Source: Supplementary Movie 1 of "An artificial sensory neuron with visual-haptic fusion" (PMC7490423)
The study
The authors build an artificial sensory neuron in which a photodetector and a pressure sensor feed one synaptic transistor through a hydrogel ionic cable. Its output current is converted to a voltage (range 0-1.0 V) and applied to cultured muscle cells on interdigital gold electrodes coated with polypyrrole. The cells are mouse C2C12 myoblasts differentiated for 5 days to form myotubes.

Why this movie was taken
It is one of three movies differing in the interval between the light stimulus (about 250 ms) and the pressure stimulus (about 350 ms). An opening card with a timing diagram gives this case: haptic first, visual later, ΔT = -1000 ms, labelled "Asynchronous". The later greyscale view shows the culture, with "GND" (ground side) at left, "+" (positive side) at right and a white cross near the centre, whose meaning is not stated. No fluorescent marker is mentioned for this movie; the imaging is probably phase contrast. Frame interval, playback speed and scale are not given.

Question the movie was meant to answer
Do the myotubes move when the device drives them with this stimulus interval, and if so where, in which direction and how much?

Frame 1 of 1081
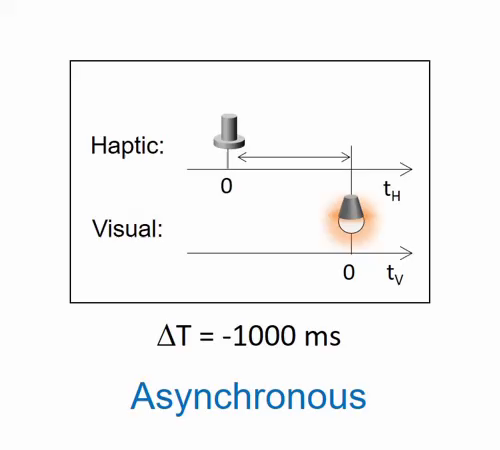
The effector here is a culture of C2C12 myotubes, multinucleate muscle cells made by the fusion of mouse myoblasts over 5 days of differentiation, lying on polypyrrole-coated gold electrodes that pass the device's voltage to them. In skeletal muscle generally, a sufficient depolarization moves the voltage sensor Cav1.1, which opens the ryanodine receptor; calcium leaves the sarcoplasmic reticulum, binds troponin and lets myosin pull on actin. The cell then relaxes as SERCA pumps the calcium back. After 5 days, sarcomeres and this coupling are probably present but immature and uneven, so some myotubes may respond while neighbours do not.

Upstream, the synaptic transistor acts like a postsynaptic neuron, adding touch and light inputs that arrive close together. The card sets pressure first and light 1000 ms later, far longer than either stimulus lasts (about 350 and 250 ms). The first response has probably largely decayed before the second arrives, so summation should be weak and the drive to the muscle low. The experiment asks whether that drive still moves the myotubes.

No cells are visible yet, since this frame shows only the timing diagram. The myotubes' resting state, alignment and any spontaneous twitching remain unknown, and the culture's first frames must supply that baseline.

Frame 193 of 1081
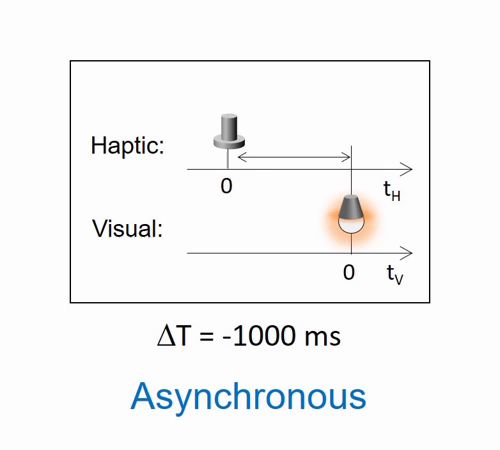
The myotubes remain out of view, because the timing card is unchanged through frame 193, so this interval says nothing about whether they rested, twitched or contracted. The card gives the order of the inputs (pressure, then light 1000 ms later) but does not mark their delivery, so no delay between stimulus and contraction can be counted from these frames.

The useful test is still to come, and the response could take two forms. A single driven twitch should begin abruptly, shorten a myotube along its long axis and then relax, probably within about a second. A sustained pull by many coupled myotubes would instead carry the whole layer slowly in one direction; the companion recordings at stronger drives (0.6 and 1.0 V) show such a slow, shared shift toward the ground side rather than twitches. Spontaneous twitching, which a few day-5 C2C12 myotubes show (PMC3534077), would look like a driven twitch in a single cell but would have no fixed relation to the two inputs. If the drive is as weak as expected, the myotubes may move little or not at all.

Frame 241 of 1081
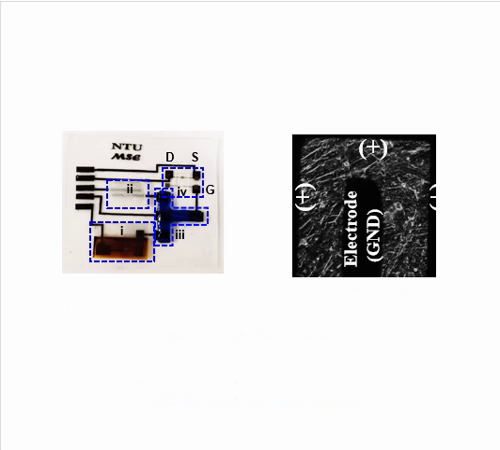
The differentiated muscle culture is now in view, as long, thin profiles beside a grounded electrode finger flanked by positive electrodes. Many are probably myotubes. Above and to the left of the finger they lie roughly parallel on a slant; to its right they are more disordered, with rounded profiles among them that may be unfused or detached cells. Cells over the finger itself cannot be seen because the electrode is dark.

This layout matters because current should cross the gap on each side and fan out around the finger's tip. In general, a long cell lying along the field develops a larger voltage difference between its ends than one lying across it, so the slanted myotubes should receive only part of the effect. With at most 1.0 V applied, orientation and immaturity could decide which cells reach threshold.

No contraction can be judged from this single view, which may be a still introducing the device.

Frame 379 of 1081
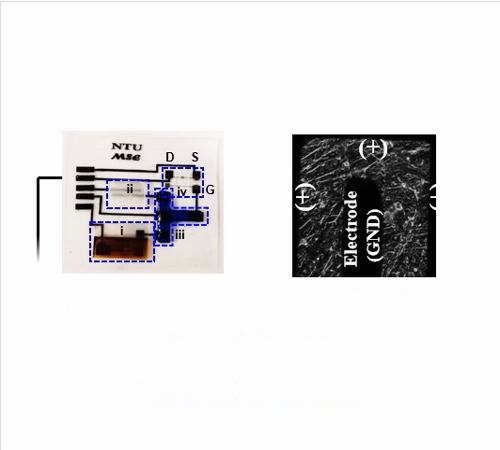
The myotubes show no change over this interval: the slanted cells beside the grounded finger and the rounded cells to its right keep the same positions and outlines. This is not evidence of quiescence, because the view is more likely a still picture within an animated diagram, as suspected earlier. It therefore cannot serve as the resting baseline.

What is being added is a lead drawn out from the terminal wired to the transistor's drain, probably the start of the path to the muscle. If so, the myotubes will receive the transistor's channel output, after the touch and light inputs have been combined at its gate, rather than either sensor's signal directly. In the body, a motor neuron would pass on such a signal by releasing acetylcholine at the neuromuscular junction. Here the electrodes replace that step, so any response would probably depend on the applied voltage depolarizing the myotube membrane directly.

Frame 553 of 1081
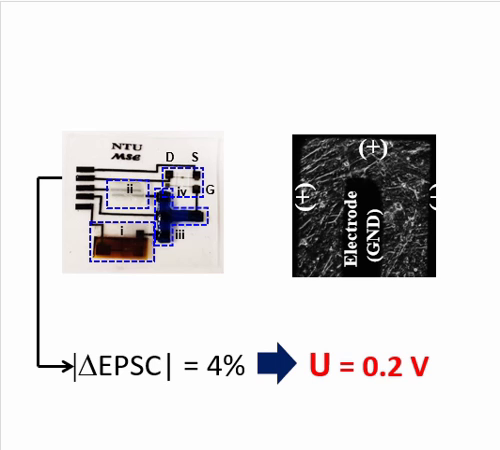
The myotubes are now assigned a drive of only 0.2 V, one fifth of the available range, derived from a 4% change in the transistor's EPSC, its version of an excitatory postsynaptic current. This small value supports the earlier expectation that inputs 1000 ms apart would sum weakly, although the card does not say what the 4% is measured against. The lead from the drain now ends at this readout, so the muscle will receive a voltage converted from the current, not the current itself.

For the cells, 0.2 V is not the membrane depolarization. Some is lost at the electrode surface, which polypyrrole generally reduces, and the rest spreads across the gap, so each myotube end probably sees only a fraction. Long, field-aligned cells close to the electrodes are the likeliest to reach threshold; many may stay below it.

The pictured cells are unchanged, so the response remains untested.

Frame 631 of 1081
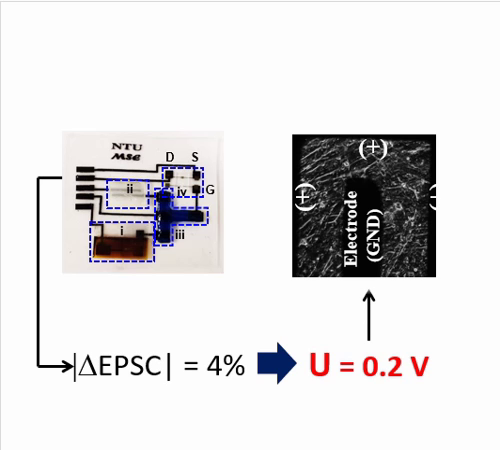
The myotubes are now shown as the target of the 0.2 V drive, with an arrow linking it to the culture. The pictured cells are a still illustration, so their unchanged outlines say nothing about a response. The arrow completes the path from sensors to muscle without marking when a pulse is delivered, and the muscle's behaviour under this drive has yet to be shown.

The route does allow a prediction about polarity. With the central finger grounded and its neighbours positive, the end of a myotube facing the grounded finger should be depolarized and the end facing a positive finger hyperpolarized. Excitation would therefore probably begin at the ground-facing end. If the immature membrane carries an action potential, it should spread along the cell within milliseconds, so the direction of any movement would probably depend more on where the myotubes are anchored and how they are coupled than on polarity.

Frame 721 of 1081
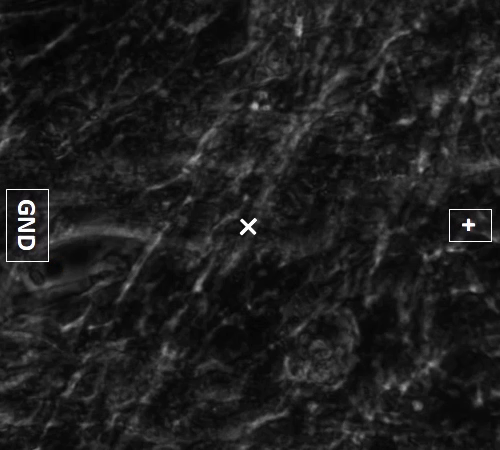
The muscle layer between a grounded and a positive electrode is now seen close up, and its myotubes lie obliquely to the field rather than along it. Long, thin profiles, probably myotubes, rise from the ground side toward the positive side. Those near the cross are steep, while some toward the upper ground side lie flatter and so should develop a larger end-to-end voltage difference at 0.2 V. If the polarity argument holds, their lower, ground-facing ends should depolarize first.

The cells are crowded and overlapping, with a rounded cluster below and to the positive side of the cross, possibly unfused or dying cells. A contracting myotube would therefore probably drag its neighbours through shared adhesions and matrix, so a moving cell need not be an excited one. Shortening along a myotube's own axis would be better evidence.

This single view shows no contraction and cannot yet establish a resting baseline. The cross is probably a fixed reference for displacement.

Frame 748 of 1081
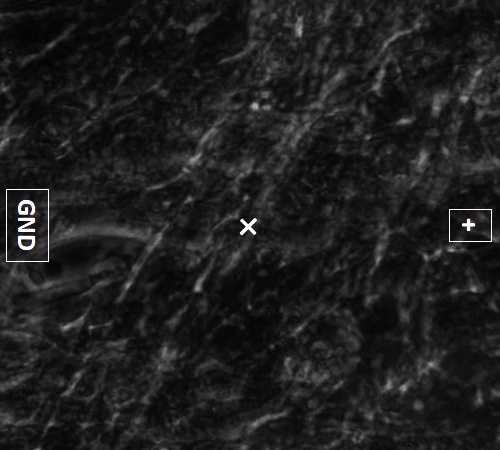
The myotubes stay mechanically quiet over this interval. The oblique cells near the cross and the thin ones on the ground side keep their length, angle and end positions, so none shortens along its axis and none is dragged by a neighbour. The outer rim of the rounded cluster on the positive side loses its bright arc within the first twenty or so frames but does not pull in. Cells elsewhere keep their sharpness, so this is probably a local rearrangement inside the cluster, not contraction or a general focus change. In the last few frames a faint veil of haze enters beyond the cluster, perhaps something loose in the medium above the layer.

This is a first candidate for the resting baseline, with no spontaneous twitching in the cells that can be followed. The pulse is not marked, so these frames cannot tell unstimulated muscle from muscle held below threshold by a 0.2 V drive. Stillness also does not rule out excitation: in another C2C12 culture, light evoked action potentials, yet only about 10% of untrained myotubes contracted, probably because sarcomeres were immature (PMC4650824). No voltage or calcium reporter is described here.

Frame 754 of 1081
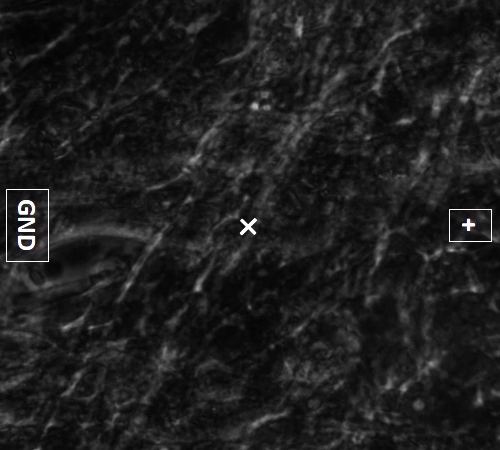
The myotubes still show no measurable shortening. The oblique cells beside the cross, the spindle-shaped cell just below the positive label and the thin cells on the ground side all keep their ends and angles.

The change on the positive side comes from above the cells. A broad, out-of-focus haze, which entered beyond the rounded cluster, advances over the cluster's outer side and the strands beside it. As it passes, the cluster's texture softens and the dark gap beside it fills in over several frames, while every structure stays in place. A detached cell or piece of debris carried through the medium would do this. A contraction that lifted or tilted the layer would keep to one patch and drag its neighbours, whereas this haze travels across cells that do not move.

The near-stillness fits a 0.2 V drive below threshold, or muscle not yet stimulated.

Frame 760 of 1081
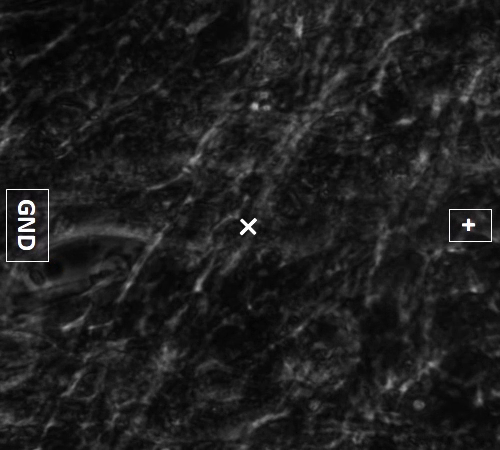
The myotube layer holds still while the out-of-focus haze passes on over it. The haze leaves the rounded cluster, so the dark gap beside it reopens step by step, and moves over the strands, the star-shaped junction and the spindle-shaped cell, where the upper part of a steep strand fades. Below it the structures reappear with the same outlines and positions, and the spindle's ends and the junction stay anchored.

The reopening gap is therefore not relaxation after a twitch: the veil that had filled it has moved away. Nothing here needs myosin to be pulling. An object drifting in the medium, probably a detached cell or debris, explains the order in which the cells dim and recover, and its travel says something about the fluid rather than the muscle.

The slanted myotubes near the cross stay still as well, so no response to 0.2 V has appeared.

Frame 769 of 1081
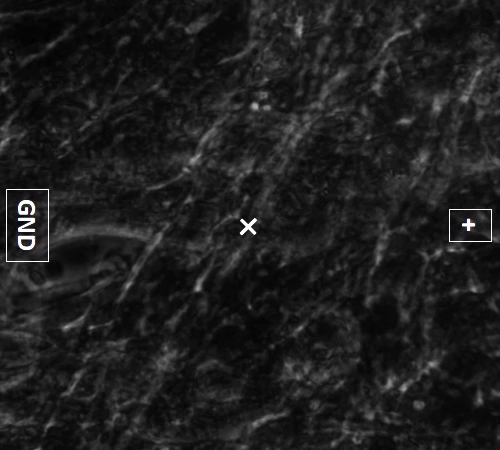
The myotubes on the positive side regain detail without shortening, because the haze has moved off them. The spindle-shaped cell sharpens, the curved process at its upper end becomes distinct, and the gap beside the rounded cluster is dark again, while the veil now lies over the strands farther up, beyond the positive label. The spindle's ends, the star-shaped junction and the bright body on the steep strand stay in place, and the slanted myotubes near the cross keep their length and angle.

This recovery is not relaxation with SERCA clearing calcium, since no pull came before it and no cell slides back. Fine detail also returns at once over the whole layer in the last frame, including beside the cross, which is a refresh of the compressed image. What remains is a shift of the whole layer toward the positive side of less than a thousandth of the field's width since the view opened. Differently oriented cells share it equally, so slight drift or settling explains it better than cross-bridge force. Any active tension at 0.2 V is too small to show.

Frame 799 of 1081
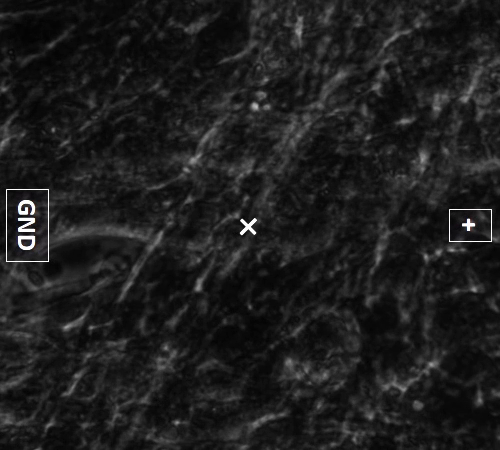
The myotubes remain mechanically quiet as the haze leaves the far end of the positive side, clearing within the first twenty or so frames. The strands above the positive label come out of it unchanged in position, with a compact bright body on the steep strand and a dark gap between the strands farther up. The haze has thus crossed the whole positive side in about forty frames, which fits a loose object carried in the medium and not a wave of contraction, since no cell was displaced as it passed.

Other changes do belong to the layer. Below, beyond the rounded cluster, a row of separate bright bodies comes to look like one jagged line, gradually and with its ends in place, so slow rearrangement is likelier than sarcomere shortening. The spindle-shaped cell keeps its ends, and the slanted myotubes near the cross keep their length and angle. The layer's total shift is still under a thousandth of the field's width, and it is toward the positive side, opposite to the slow shift seen at stronger drives in the companion recordings. The stillness continues to fit a 0.2 V drive below contraction threshold, but the pulse is unmarked, so a stimulus may not yet have arrived.

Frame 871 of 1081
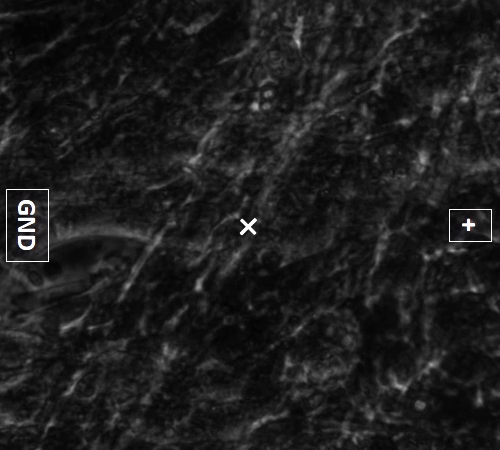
The myotubes still do not shorten: the slanted cells near the cross, the spindle-shaped cell and the strands on the positive side keep their ends and angles. What changes is small and slow. Within the rounded cluster, a round body on the rim becomes distinct and a second appears beside it by the end. Among the small refractile bodies above the cross, one shifts away from its neighbours, and a free round body beside the jagged junction beyond the cluster creeps slightly toward the positive side. These bodies are probably vesicles, blebs or loosely attached cells, moved by their own dynamics or by the medium rather than by sarcomeres.

The jagged junction's near end brightens, dims and partly brightens again, while its far end holds its brightness and place. Slow shape change in an anchored process, probably driven by non-muscle actin, could do this, but a local focus change could too, and no neighbouring cell is pulled in step. Any force at 0.2 V therefore remains too small, or too well resisted, to show as contraction.

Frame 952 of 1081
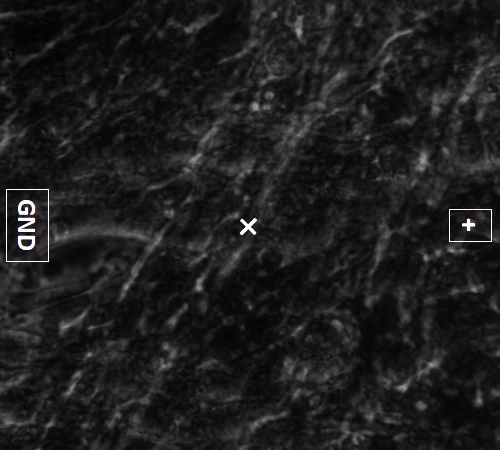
The living layer keeps remodelling slowly, but no myotube contracts. Beneath the arched border on the ground side, a ring-shaped body loses its distinct rim while the folded material nearby gains contrast. A small bright body gradually emerges at the upper end of the straight, slanted myotube, whose own two ends and angle do not change. The arch also holds its curve, so nothing is tugging on it.

These gradual, independent changes fit vesicle traffic, membrane ruffling or blebbing, probably driven by non-muscle actin and motor proteins, better than sarcomeres pulling along a cell's axis. Bodies drifting through the focal plane could look similar. Being on the ground side does not tie them to the 0.2 V drive, since their onset is not abrupt.

Slow remodelling also raises a caution about time: if playback is accelerated, a brief twitch could fall between recorded images. The firm conclusion is that there is no sustained shortening.

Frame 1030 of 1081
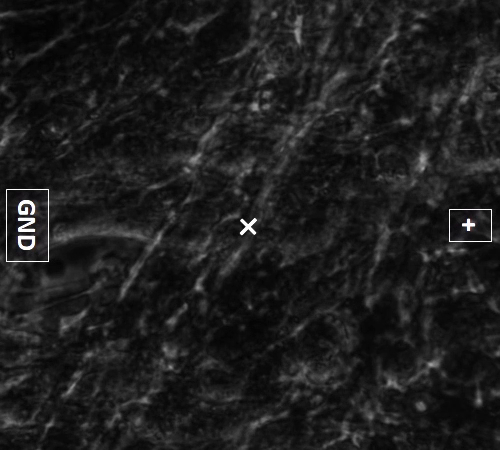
The myotubes end this interval as they began it, without shortening, while small structures in the layer keep rearranging. In the rounded cluster, the bright body inside the rim fades over the first half and does not return, leaving a darker centre and a more fibrous lower part. A dissolving bleb or a vesicle leaving focus could explain this, and the rim does not draw inward.

Farther up on the positive side, a thin process loses its bright, curved upper end fairly late, leaving a steeper, straighter strand. The tip may have detached or retracted, probably through non-muscle actomyosin, or simply dropped out of focus. Contraction is less likely, because the strand's lower part stays put and no neighbour is dragged.

The jagged junction redistributes its brightness between anchored ends, and the spindle and the slanted myotubes keep their ends and angles. With little of the movie left, the culture still fits a 0.2 V drive too weak for visible contraction, though the unmarked pulse leaves that unproven.

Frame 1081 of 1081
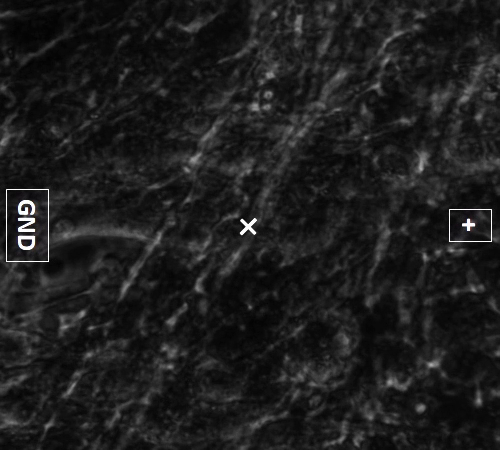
The myotubes finish the movie without measurable shortening: the straight slanted cell and the spindle-shaped cell keep their lengths to within about 1%. Across the whole close-up the layer ends within a thousandth of the field's width of where it began, having edged toward the positive side and back, and the parts followed creep by no more than about 0.2%. Small structures keep changing instead. A bright body builds up just inside the rounded cluster's rim over the second half while the rim stays put, which fits a bleb or vesicle forming or moving into focus. Farther up on the positive side, the thin process gradually regains its curved upper end, so slow bending or a focus change fits it better than detachment. The jagged junction separates again into bright spots at its two anchored ends.

These slow, uncoordinated changes probably reflect non-muscle actin, membrane traffic and focus changes, not sarcomeres. For haptic input 1000 ms before visual, the layer shows no directed movement. In the companion recordings of what appears to be the same patch, it slides steadily toward the ground side by about 0.9% of the field's width at 0.6 V and 1.2% at 1.0 V. That contrast is expected if weak summation leaves a 0.2 V drive below contraction threshold. With the pulse unmarked and no calcium reporter, subthreshold excitation or a missed brief twitch remains possible.

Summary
In this system, pressure and light inputs are combined at a synaptic transistor, whose output is applied as a voltage to C2C12 myotubes. A myotube depolarized past threshold should release sarcoplasmic calcium, let myosin pull on actin, shorten along its axis and relax as SERCA removes the calcium. The early frames give only the design: pressure precedes light by 1000 ms (frames 1-193), and a 4% EPSC change is assigned a 0.2 V drive (by frame 553), consistent with weak summation. The culture pictured there is a still.

The close-up, seen by frame 721, shows myotubes lying obliquely between ground and positive electrodes. From there to frame 1081, the slanted cells near the cross and the spindle-shaped cell on the positive side keep their ends and angles. Between about frames 743 and 787 an out-of-focus haze travels across the whole positive side, dimming each structure in turn and leaving it in place; it is probably a detached cell or debris in the medium, not a twitch. From about frame 799 to the end, small bodies and processes rearrange slowly and without coordination, which does not look like sarcomere shortening.

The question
The myotubes show no directed movement that I can attribute to the drive, so there is no site or direction of contraction to report. The layer as a whole edges toward the positive side by less than 0.1% of the field's width by about frame 800 and then returns; its parts creep by no more than about 0.2%. Cells of every orientation share the early shift, so it looks like drift or settling.

The companion recordings show what a response looks like. With inputs 100 ms apart (41% EPSC change, 0.6 V) and simultaneous (70%, 1.0 V), what appears to be the same patch slides steadily toward the ground side by about 0.9% and 1.2% of the field's width over the same number of frames. The movement is slow and shared, with no separate twitches. Against that, this movie is the near-zero case, and the three together fit a response that grows with the drive and so with closer stimulus timing.

The answer is still partial. Sustained contraction is ruled out in the cells that can be followed, but the pulse is unmarked and the timing and scale are unknown. A missed brief twitch or subthreshold excitation remains possible. With one recording per condition and no undriven control, drift in the companion movies cannot be excluded.

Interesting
First, at the stronger drives the layer moves almost as one sheet, though its myotubes lie at different angles. The difference from this movie is clear; that coupled myotubes outside the view pull the sheet is a guess. Wider fields, fixed fiducial marks on the substrate and an undriven control would separate pull from stage drift.

Second, bodies appear and fade inside the rounded cluster on the positive side (frames 799-1081) while its rim stays put, and small refractile bodies above the cross rearrange (mainly frames 831-951) beside still myotubes. They may be vesicles, blebs or dying cells; confidence in their identity is low. Annexin V, membrane and myosin heavy chain staining, with z-stacks, would distinguish these.

Third, most traceable myotubes lie obliquely to the field. The orientation is clear; that it raises their threshold is a guess. Aligning myotubes on grooves along or across the field, then imaging calcium and displacement over 0-1.0 V, would test this and show whether 0.2 V excites cells without shortening them. In another C2C12 culture, only about 10% of light-sensitized but untrained myotubes contracted when flashed (PMC4650824), so excitation without contraction is plausible.

